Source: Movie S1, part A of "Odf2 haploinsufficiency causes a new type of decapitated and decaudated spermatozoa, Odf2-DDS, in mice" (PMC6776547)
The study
The authors made mice carrying one deleted copy (exons 6 and 7) of Odf2, which encodes a cytoskeletal protein of the outer dense fibres of the sperm tail. They compare the structure, movement and fertility of sperm from these Odf2+/- males with those of wild-type males.

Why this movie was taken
It is the low-magnification wild-type (Odf2+/+) control in a set of four clips, with low and higher magnification views of each genotype. Live sperm in a drop of culture medium are filmed by transmitted light with a x20 objective; elsewhere in the paper, sperm for motility tests come from the cauda epididymis and are washed in TYH medium. There is no fluorescent marker, and colours carry no label information. Single panel. The methods give 30 frames per second for 15 s, but the file has 164 frames, about 93 distinct, so the real time per frame is unsure. No clock or scale bar. The paper does not identify the round bright objects.

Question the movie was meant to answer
How do wild-type sperm move in the culture medium, as a reference for Odf2+/- sperm?

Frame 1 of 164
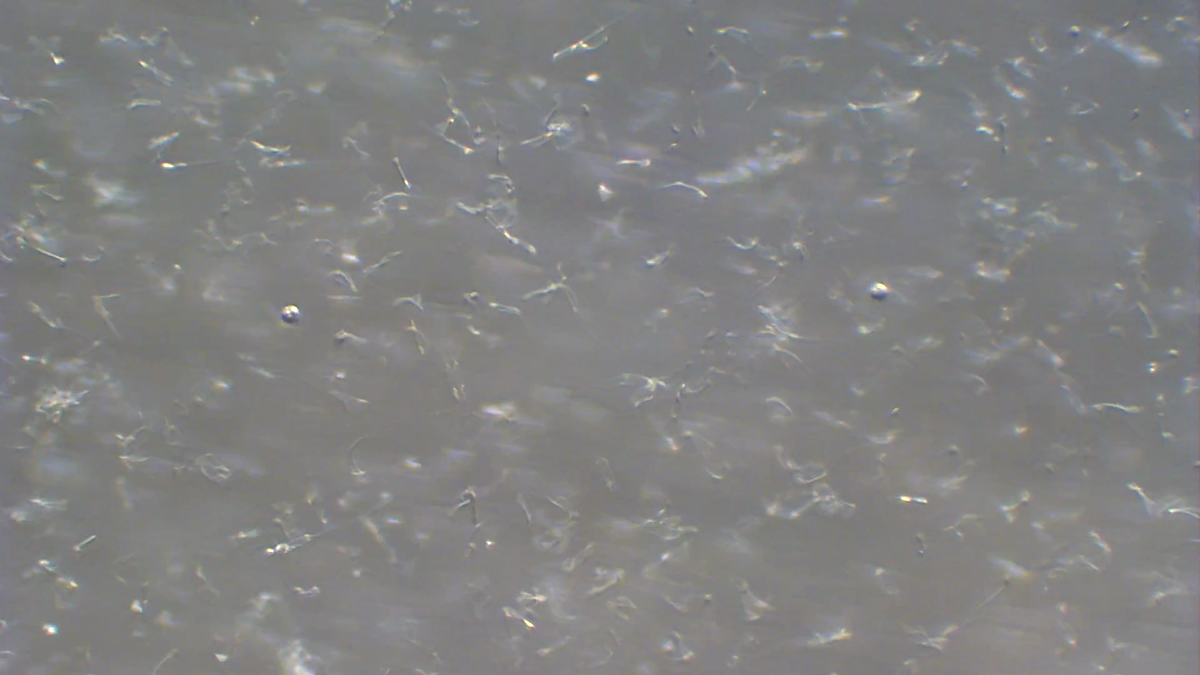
These are wild-type mouse sperm, each a compact head driven by a long flagellum. From general knowledge, dynein motors slide the microtubule doublets of the tail's 9+2 axoneme, and structural constraints turn that sliding into bends that travel toward the tip. Outer dense fibres, which contain ODF2, run alongside the doublets through the midpiece and much of the principal piece. They are thought to stiffen the tail, store elastic energy and protect it from shear. Sperm are largely quiescent in the cauda epididymis; in medium, bicarbonate normally raises cAMP and activates the beat. This clip sets the reference for asking whether losing one Odf2 copy disturbs that movement.

The sperm form a dense suspension several layers deep, with sharp cells among many blurred ones above or below focus. They point in many directions, so no shared heading is evident. Some tails are nearly straight, others arc or loop, and several look doubled or smeared, probably because they were beating during the exposure. A few sperm are gathered in tangled clumps, which could be head or tail adhesion or simply overlap in depth. The two refractile spheres are unidentified; they carry no visible flagellum and may be round cells or droplets. A single frame cannot show how many sperm are swimming.

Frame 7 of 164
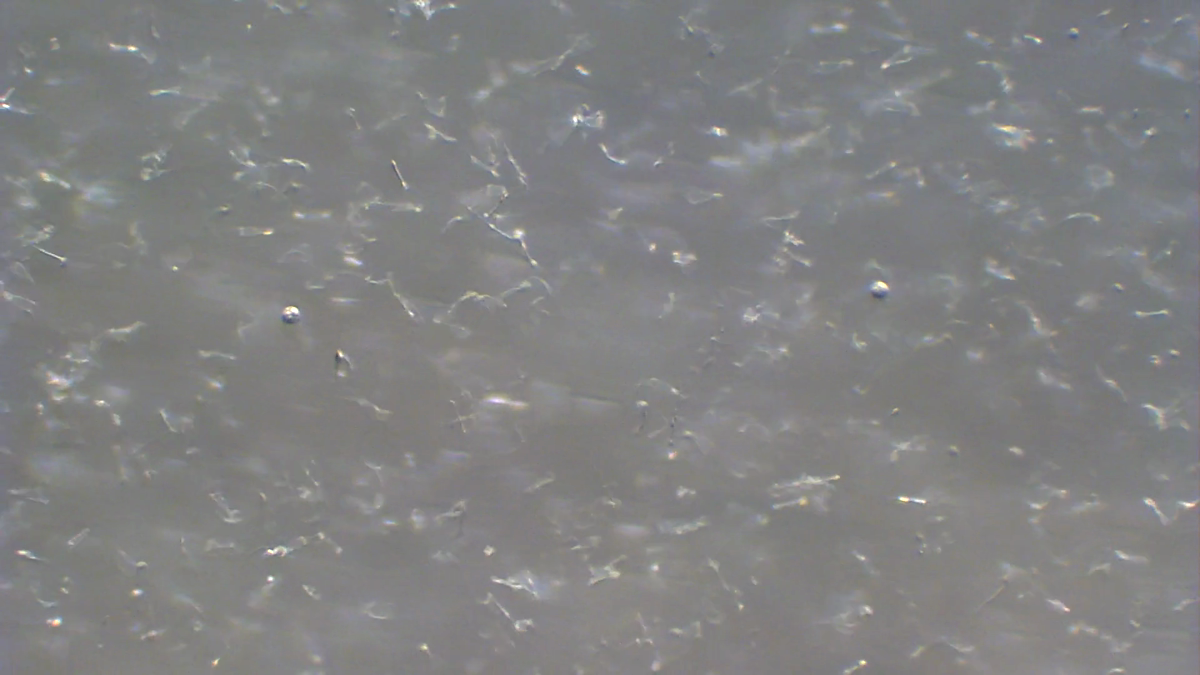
Most of these wild-type sperm are actively motile: within a few frames, nearly every sharply focused cell has changed place, turned or left the focal plane, and tails that were arced have straightened or bent elsewhere. Bulk flow is not carrying them, because the two spheres stay put while neighbouring sperm move in different directions. At this scale viscosity dominates and a cell cannot coast, so the movement must come from continuing flagellar bending, presumably driven by ATP-powered dynein along the axoneme.

A minority behave differently. Several straight, rod-like sperm keep the same position and angle, so they are probably immotile or stuck to the glass. The clump left of the right-hand sphere changes shape but stays roughly in place, as expected if its members beat while tethered or crowded together. The others move too far between distinct frames to be followed with confidence, so neither speed nor beat frequency can be read here.

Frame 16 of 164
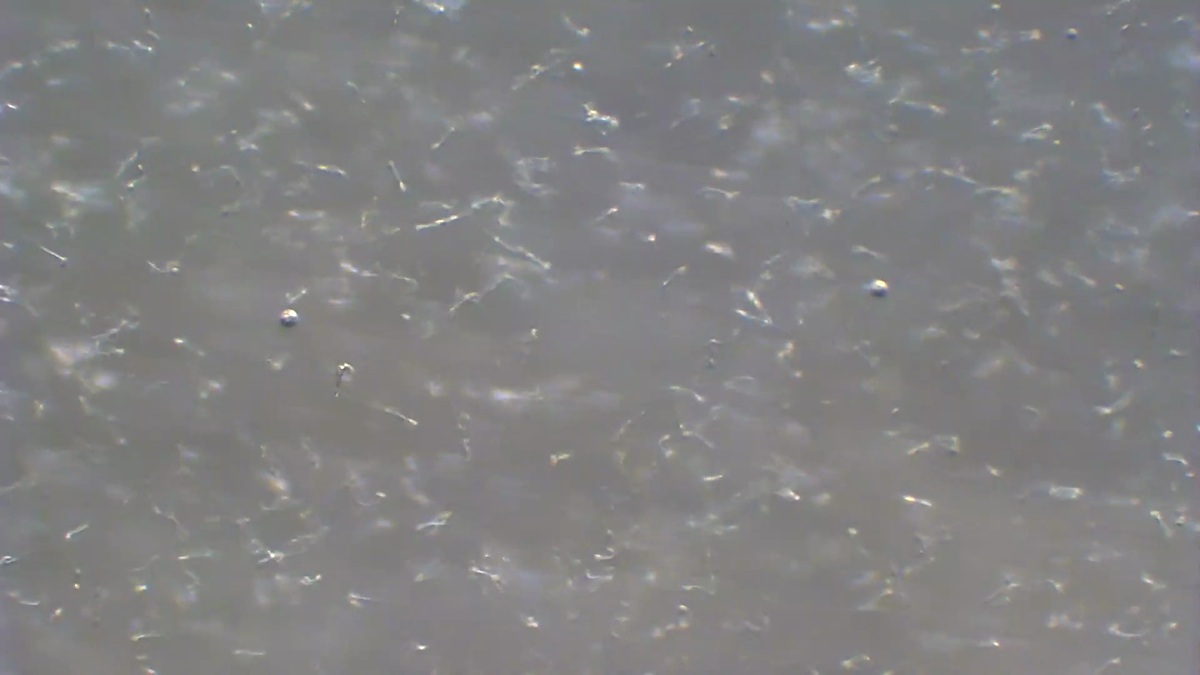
The sperm population keeps swimming in mixed directions, but this interval best shows that a change of shape and forward progress can come apart. The bent sperm below the left-hand sphere keeps a hairpin form while its side arm curls inward above a trailing end, and the whole cell slides away from the sphere by about three-quarters of the sphere's width. It is therefore not fixed to the glass. Free swimmers look different from one frame to the next, whereas this cell alters gradually, so it may be a weakly beating sperm or an immotile one with a bent tail slowly turning in the fluid.

The cluster left of the right-hand sphere opens from a compact knot through a branched shape into two slender, splayed profiles. These may be two sperm held close together, or one tail caught at two positions, so adhesion is not established.

The straight rods above and to the left of the left-hand sphere still show no bending, which strengthens the view that they are immotile rather than just tethered. Most other cells are replaced by new profiles, consistent with free swimming through a thin focal plane.

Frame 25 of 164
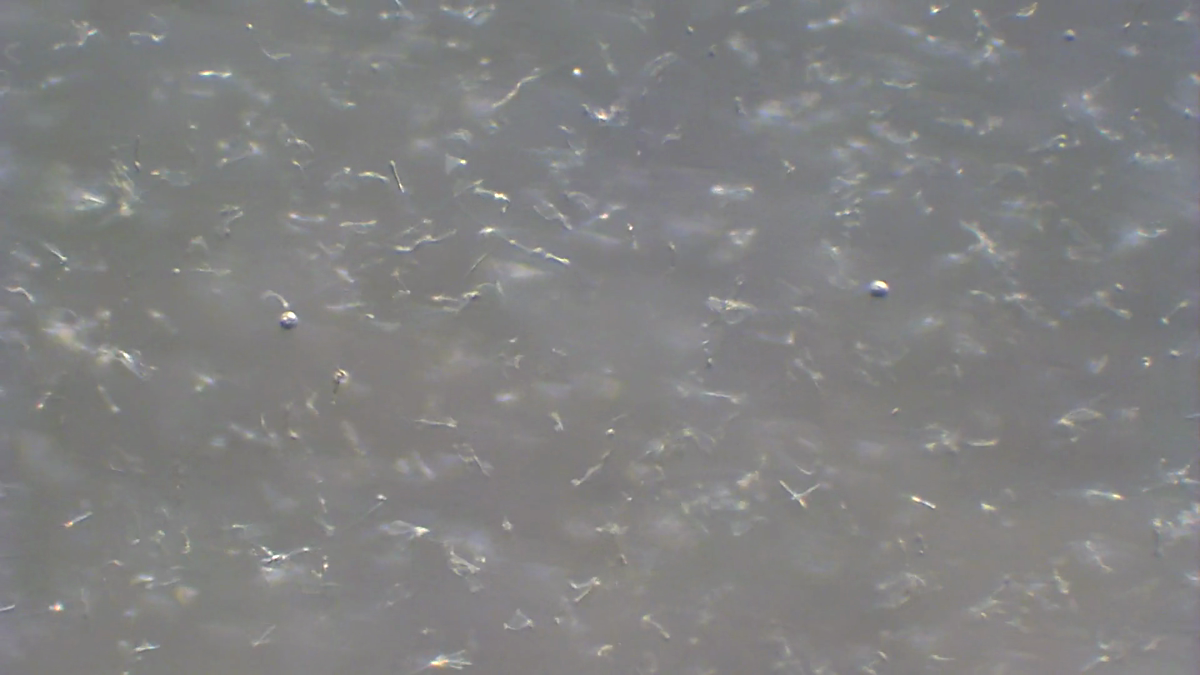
The wild-type sperm stay vigorously motile, and the main new evidence concerns which cells are held in place. The branched tangle in the lower left keeps its location while its outline shifts, as expected if living flagella beat within a group that is stuck together or to the glass. The splayed pair left of the right-hand sphere, by contrast, is no longer recognisable, so its members have probably swum apart or left focus; lasting adhesion there now looks less likely.

Beside the left-hand sphere, a short profile fades and is replaced by a curved, tail-like arc that reaches the sphere. This could be a sperm attached by one end and beating, or successive cells passing over it. The sphere barely moves, so it is probably resting on the glass.

The bent sperm below that sphere rounds up step by step into a compact ring with a trailing end, and drifts a little further from the sphere. Such slow change fits a hairpin-shaped cell turning end-on as well as a curling tail, so it is poor evidence for tethered beating. The straight rods remain unbent.

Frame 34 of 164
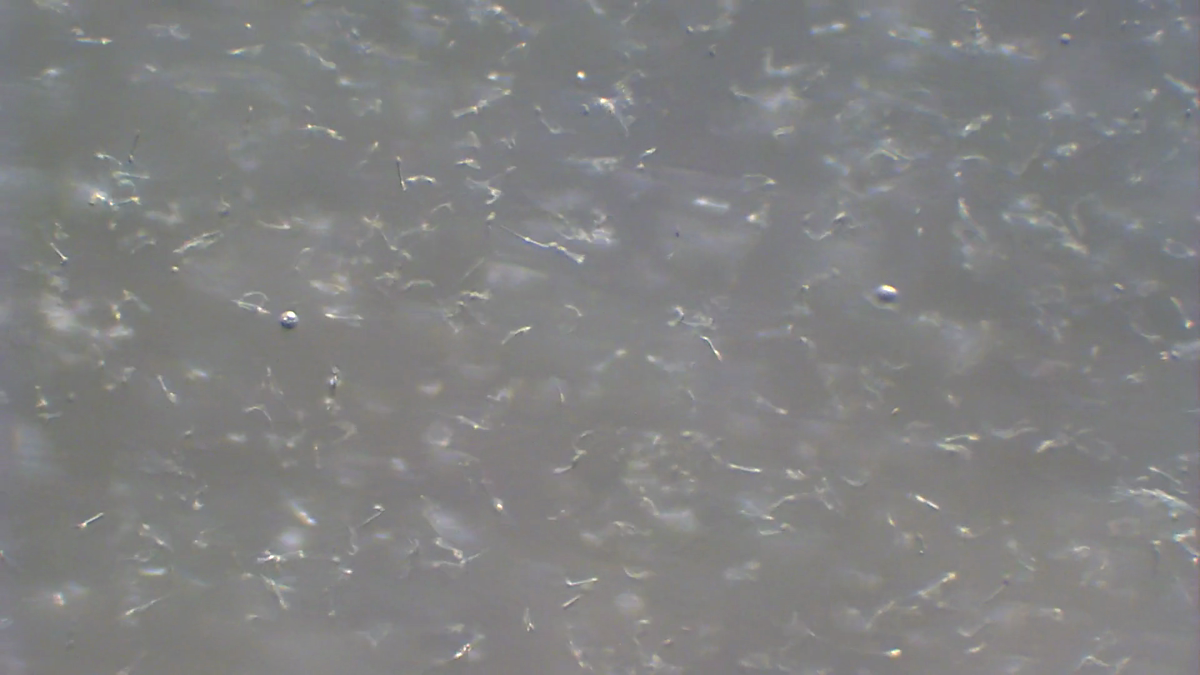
The freely swimming sperm keep beating and turning over within the focal plane, while the non-bending ones show that passive transport also acts here. The straight rod at the lower left slides steadily sideways by a fraction of its length, with its angle almost unchanged and no visible bend. A cell without a beat cannot propel itself, so it is probably carried by weak local flow, perhaps stirred by neighbouring flagella or caused by drift in the drop. The right-hand sphere also creeps, while the left-hand one stays put, so the motion is not a shift of the whole field. I earlier described these rods as stationary; at least this one is immotile but not firmly stuck.

Beside the left-hand sphere, the arc breaks up, a straight tail-like profile follows, and then an open, doubled loop forms. This fits a beating tail or successive passing sperm, so attachment remains unproven. The ring-shaped sperm below flattens into a narrow, upright profile. A bent cell turning edge-on would look like this, although a tail folding against the body remains possible.

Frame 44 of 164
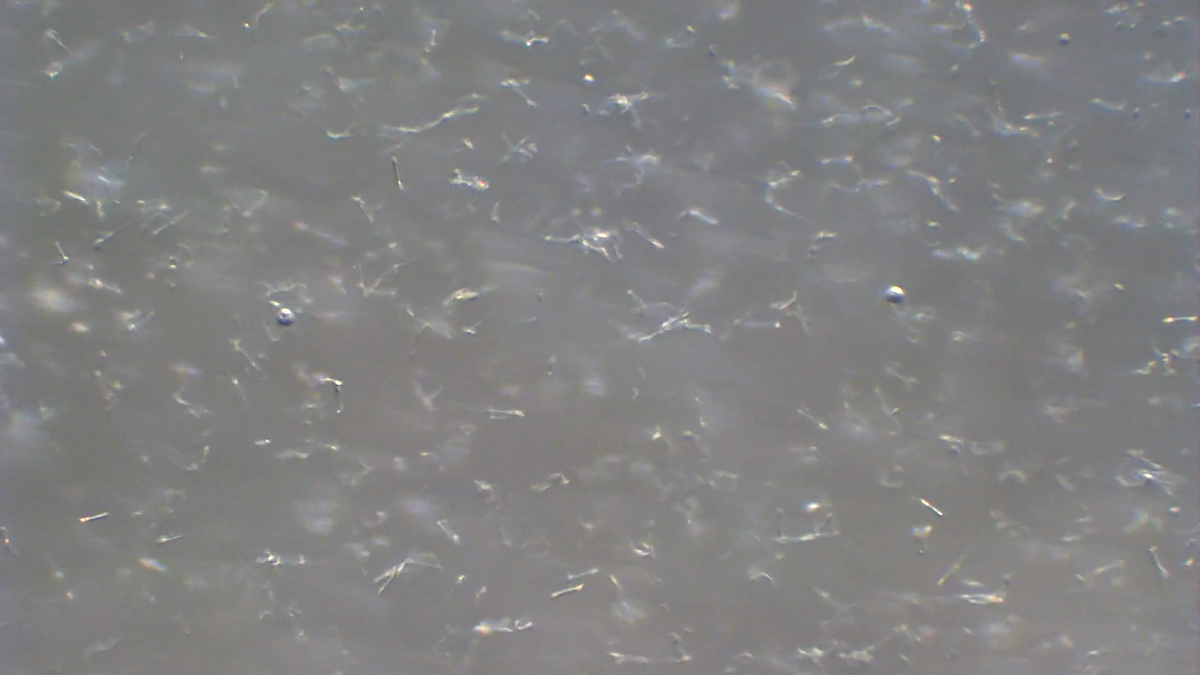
The free sperm keep beating and moving through the focal plane, with no sign of slowing, while one immotile cell now shows more clearly what passive motion looks like. The straight rod at the lower left turns gradually toward the horizontal and shifts only slightly, without bending. A rigid, non-beating sperm would do this in weak local flow, perhaps stirred by beating neighbours, or if one end were lightly held. The right-hand sphere creeps onward while the left-hand one edges the opposite way, again arguing against a uniform shift.

The looped profile beside the left-hand sphere shrinks, gives way to a straight profile touching the sphere, and is then gone, before a branched shape appears above it. This favours passing sperm over lasting attachment. Below, the bent sperm opens again, now with its side arm on the opposite side of the upright part from where it began. Since the arm first shortened and then lengthened on the other side, the cell has probably turned about its own long axis. That could be passive rotation of a stiff, bent sperm or a slow swing of its tail.

Left of the right-hand sphere, branched profiles persist near one place, so earlier doubts about lasting association there may have been too strong.

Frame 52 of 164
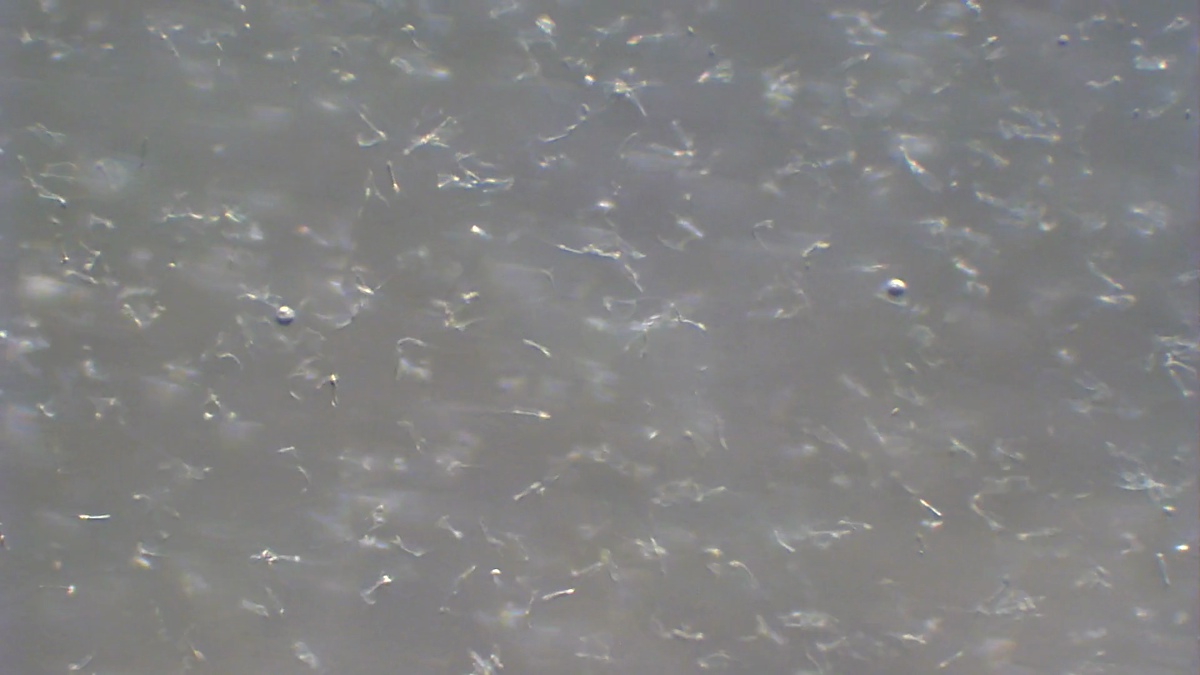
The free wild-type sperm remain actively motile, while a few straight cells now show what being held, or merely carried, does to a sperm. The straight rod above and to the left of the left-hand sphere shrinks toward a point while its lower end keeps its place. It is probably stuck by that end and tilting toward the line of sight, since no bend passes along it. The rod at the lower left turns further toward the horizontal with almost no displacement, so its rotation probably comes from local flow or a light contact rather than propulsion.

The bent sperm below the left-hand sphere keeps its bright bend in nearly one place while its side arm stays extended, then shortens by the last frame. The tail may be folding, or the arm may be tilting out of the focal plane.

Profiles recur against the upper side of the left-hand sphere, first looped, then straight, arched and branched. My preference for passing sperm there was too firm: a beating cell held nearby is equally plausible. Branched groups left of the right-hand sphere and at the lower left also persist as their outlines change, consistent with crowding or adhesion among motile cells.

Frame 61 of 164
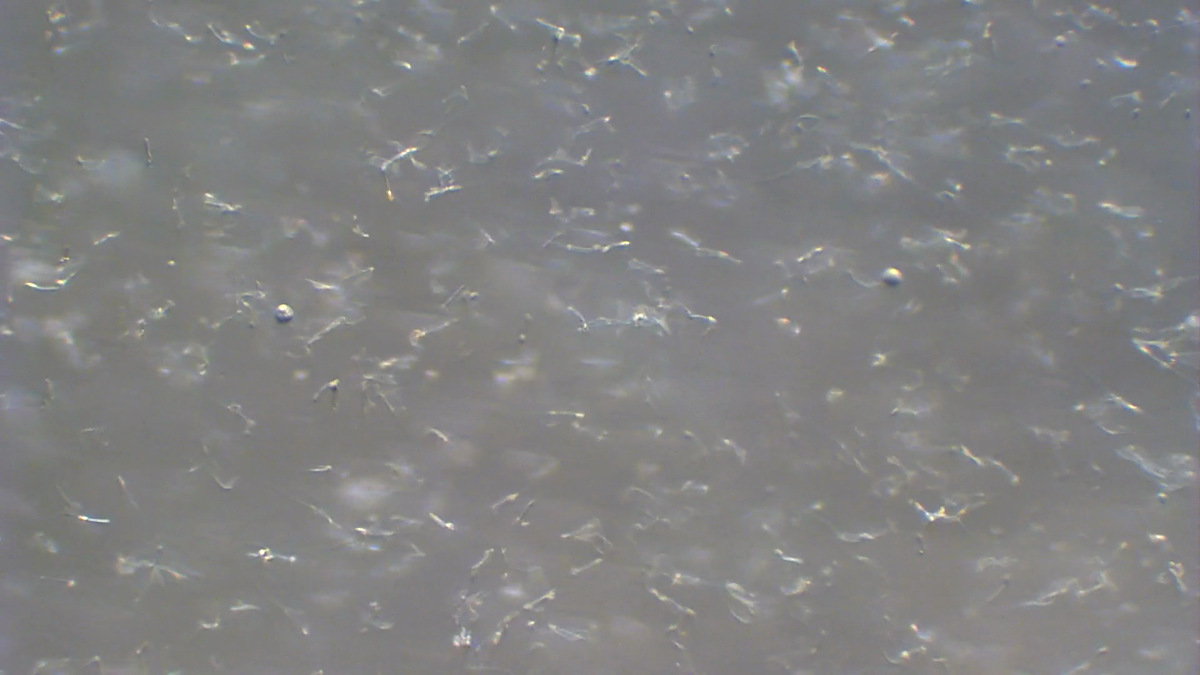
The free wild-type sperm keep beating and moving through the focal plane, while several neighbours spend their beat without travelling. In the central tangle, one bent arm keeps its place while the knot beside it tightens and loosens, suggesting several motile sperm crowded or stuck together. At the lower right, a straight sperm keeps its angle without bending while another cell meets its lower end, making a V and then a branched group; the changes come from arrivals around an apparently immotile cell.

The bent sperm below the left-hand sphere lengthens its side arm again, and then holds the same outline from frame to frame while neighbouring swimmers change completely. So steady a form suits a stiff, bent cell better than a vigorous tail working against an anchor. The straight sperm above and to the left of the sphere is now seen almost end-on, with its lower end still in place.

A slender profile recurs on the left side of the creeping right-hand sphere, ending as a curved tail-like thread. A sperm attached there could be nudging it, though passing cells remain possible.

The lower-left rod tilts slightly, and a faint thread now meets its left end. If that is its own tail, my view that it is immotile needs caution; a crossing sperm is equally plausible.

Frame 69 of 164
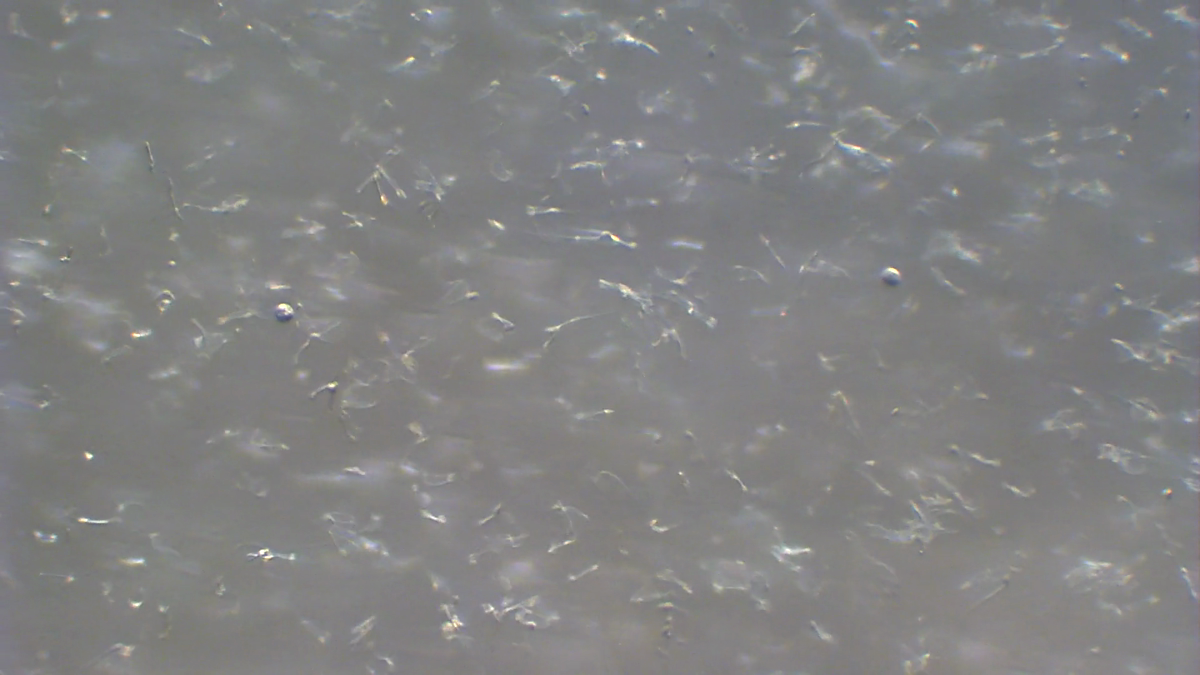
The wild-type sperm keep beating and swimming in mixed directions with no sign of slowing, and active cells gather around others that do not move themselves. Above and to the right of the left-hand sphere, a straight sperm keeps its bright lower end and its tilt while slender arms rearrange at its upper end, from side branches to a fan spreading downward from that end. The straight cell is probably immotile or held, with motile sperm crossing or briefly caught at its tip, although overlap in depth could look similar. The central tangle loses its left arm but keeps the right one, so some members probably leave or go out of focus while others stay together.

Between the bent sperm and the lower-left rod, a faint crescent keeps its curve while drifting slowly, then fades. Curvature alone is therefore not evidence of beating; this cell may be immotile with a bent tail. The bent sperm below the left-hand sphere supports the same caution, because its outline stays almost unchanged throughout the interval.

The thread beside the right-hand sphere is gone, making the attachment I suggested less likely. The rod's thread also fades while the rod stays unbent, favouring a crossing cell.

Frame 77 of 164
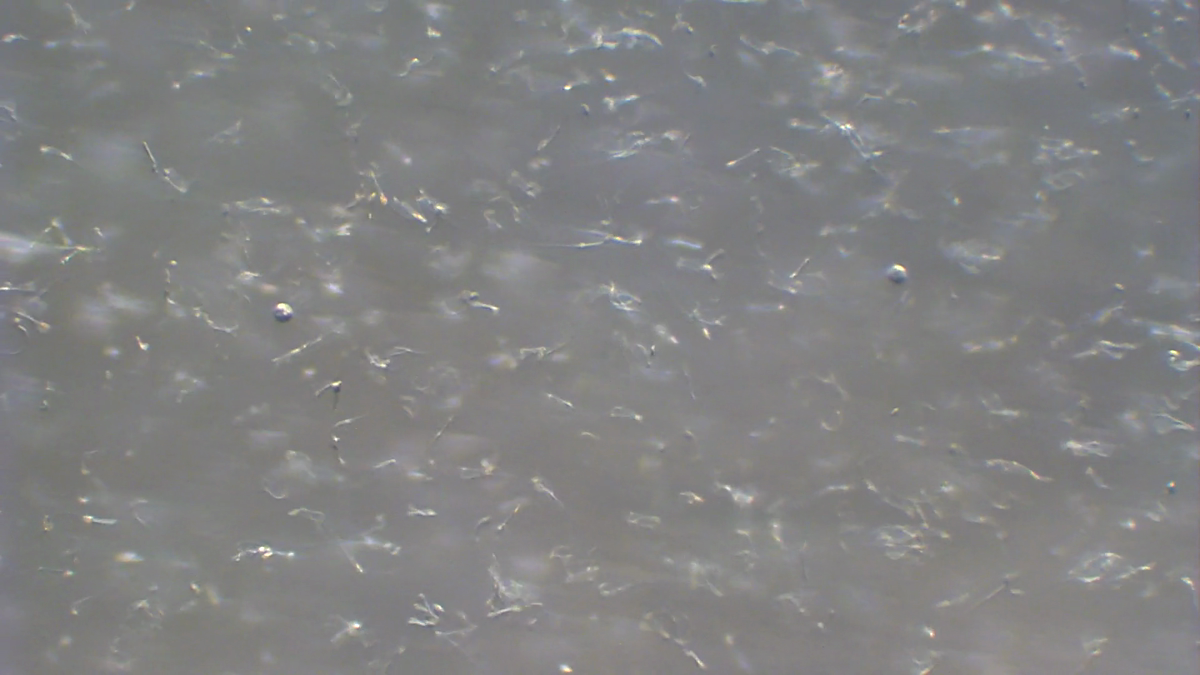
The wild-type sperm remain vigorously motile, and groups can apparently beat without travelling even away from the sharpest focal plane. Just right of the right-hand sphere, a soft-focused group spreads into a fan, broadens and narrows while staying nearly in place. If its members are stuck together, their thrusts in different directions would largely cancel; attachment to a surface or repeated crossings could look similar.

The central tangle sheds short separate profiles on its right, while its knot stays together and shifts toward the left-hand sphere by roughly a sphere's width. Motile sperm caught together may be travelling as one group. Just above it, one long sperm lies flat in focus, with a kinked front part and a thin tail trailing behind. The kink flattens by the last frame, so the cell is probably alive and flexing.

The bent sperm below the left-hand sphere keeps its outline while a long profile extends beneath it and then breaks into short pieces, probably a separate passing cell. The straight sperm above and to the left of that sphere, seen end-on before, lengthens on the other side of its fixed lower end, as a pinned cell slowly swinging round would. The lower-left rod remains unbent.

